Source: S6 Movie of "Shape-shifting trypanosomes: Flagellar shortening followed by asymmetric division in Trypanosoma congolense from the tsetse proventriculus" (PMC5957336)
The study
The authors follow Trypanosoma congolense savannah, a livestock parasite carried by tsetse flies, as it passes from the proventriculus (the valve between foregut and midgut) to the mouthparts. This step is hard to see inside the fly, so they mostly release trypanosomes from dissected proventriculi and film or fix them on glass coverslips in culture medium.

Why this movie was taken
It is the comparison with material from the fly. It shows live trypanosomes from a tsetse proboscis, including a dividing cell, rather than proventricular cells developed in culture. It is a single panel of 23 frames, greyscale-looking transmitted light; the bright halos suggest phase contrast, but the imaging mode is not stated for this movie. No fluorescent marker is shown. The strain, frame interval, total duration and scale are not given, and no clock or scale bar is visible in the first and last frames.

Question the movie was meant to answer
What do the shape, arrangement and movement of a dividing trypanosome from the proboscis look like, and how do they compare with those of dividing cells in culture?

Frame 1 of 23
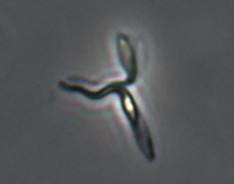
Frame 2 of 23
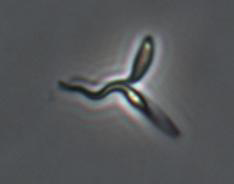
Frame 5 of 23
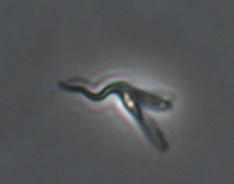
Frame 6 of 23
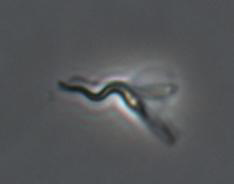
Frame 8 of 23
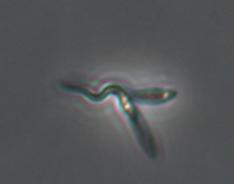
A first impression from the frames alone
The shorter cell has a tapered tail that lay alongside the longer cell's slender portion and is progressively exposed. Frames: in frame 1 the shorter body's base hooks sharply and a second dark strand follows the outside of the arch. In 2-17 only the club-shaped part stands clear. In 18-19 a curved tail is visible, and by 21-23 it can be followed farther toward the held end, with a faint continuation. Inference: the shorter cell is longer than its club suggests, and its narrow end was aligned parallel with the partner's narrow end. Gradual uncovering or peeling fits better than a point junction at the crest. Stretching of a thin link is not excluded. If the blunt ends are posterior, which was not seen, the last contact is along the anterior parts.

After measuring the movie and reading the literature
Daughter parasite's thin tail appears as mother moves
In one dividing parasite pair from a fly's mouthparts, the small daughter cell turns out to have a thin tail that shows when the mother swings away; this fits the flagellar tether that the paper already describes.

What could not be tested comes first. This is one pair and one event, with no label, scale, clock or view of contact with the glass. The cells' polarity and the true end of the tail are not visible. A test that should have shown three dark lines, if a tail lay beside the mother, resolved only two in 12 of 12 frames.

The movie shows a long trypanosome held at its left end and a shorter, club-shaped cell joined to it part-way along. The first reader proposed that the club has a narrow tail that lay alongside its partner and was progressively exposed.

The tail is real: in 6 of 6 frames after frame 17 a dark strand 3-5 px wide continues about 20 px from the club. It probably existed before. In frames 2-4, 11 and 17 the upper line of the arch lies on average within about 1 px of the later tail, though in six other frames it is 1.3-2.5 px away. The arch looked wider before than the mother alone did after, but the width control was poor, and the mother's own edge could account for part of the line. The distance from the blunt tip to a fixed point on the strand did not grow (64.6-68.7 px before, 61.5-64.6 px after). That disfavours stretching, although it does not reach the tail's end.

'Progressively' fails. The tail appears in one step, when the long cell's loose body swings across between frames 17 and 18. Later shifts are about 4 px, partly masked and with changing focus. The faint continuation in 20-23 lies at a compression-block row. Frame 1 is unresolved.

The anatomy is in the source paper. It says that the daughter is tethered to the centre of the mother by a long free flagellum. Fig 9J, Fig 5G and S3 Fig L show daughter flagella reaching the mother's mid-region. Sampled frames of 2 of 3 culture movies show a narrow daughter end at the junction; 0 of 3 show this uncovering. That the tail is anterior and flagellar is inferred from the paper.

What remains is the movement: the mother comes off and the tail stays nearly still. A daughter flagellum already stuck to the glass would explain this, and the paper says such attachment forms as division progresses. But it also reports that most daughters were lost after calcium treatment, so are not yet attached before abscission. I therefore hold that idea at low probability. The nearest outside work is the flagella connector of procyclic T. brucei, which holds new to old flagellum about half way along. The finding is a live illustration of the paper's own account.

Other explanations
1. A thin link is stretched. For: true end not located, about 4 px change. Against: tip-to-strand length does not grow (64.6-68.7 before, 61.5-64.6 after); club base stays. About 8%.
2. The upper line in 2-17 is only the mother's edge and the tail was hidden under or out of focus near her. For: two lines in 12 of 12 frames, mother alone has two edges. Against: positional coincidence and larger separation. About 25%; the tail would still pre-exist.
3. Progressive peeling in 18-23. Against: about 4 px, masked ends, focus change. About 8%.
4. Abscission between 17 and 18. For: bright gap at x about 110 in 18-19. Against: phase halo can give it; apparent contact again at 20. Cannot tell.
5. Cytoplasmic bridge. For: bridges occur before separation, and the paper infers microtubule links. Against: drawn there as broad and at the mother's posterior. About 10%.

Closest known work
PMC5957336 (source, opened): same species and anatomy, flagellar tether and later attachment; what is left is only the single movement, mother lifting off the daughter's tail.
PMC6771564 (opened in passages): procyclic T. brucei, flagella connector holds new flagellum tip about half way along the old one and is cut at variable points; different species and stage.
PMC4731218 (opened in passages): structure of that connector; notes flagellum-tissue junctions in T. congolense.
PMC5039179 (opened in passages): asymmetric division of T. vivax in tsetse mouthparts; fixed cells.
PMC9826329 (not opened, abstract start only): new flagellum tip attachment differs among bloodstream African trypanosomes.

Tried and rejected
Three-line test for tail beside mother: two separate lines in 12 of 12 frames, against a resolved side-by-side arrangement. Thresholded tip finding failed and was replaced by an edge-based one. Straightened-arch width unreliable at bends. Held-part width control contaminated. Faint continuation rejected as likely codec row. Side strand at x=68-97 not assigned: phase fringe not excluded.

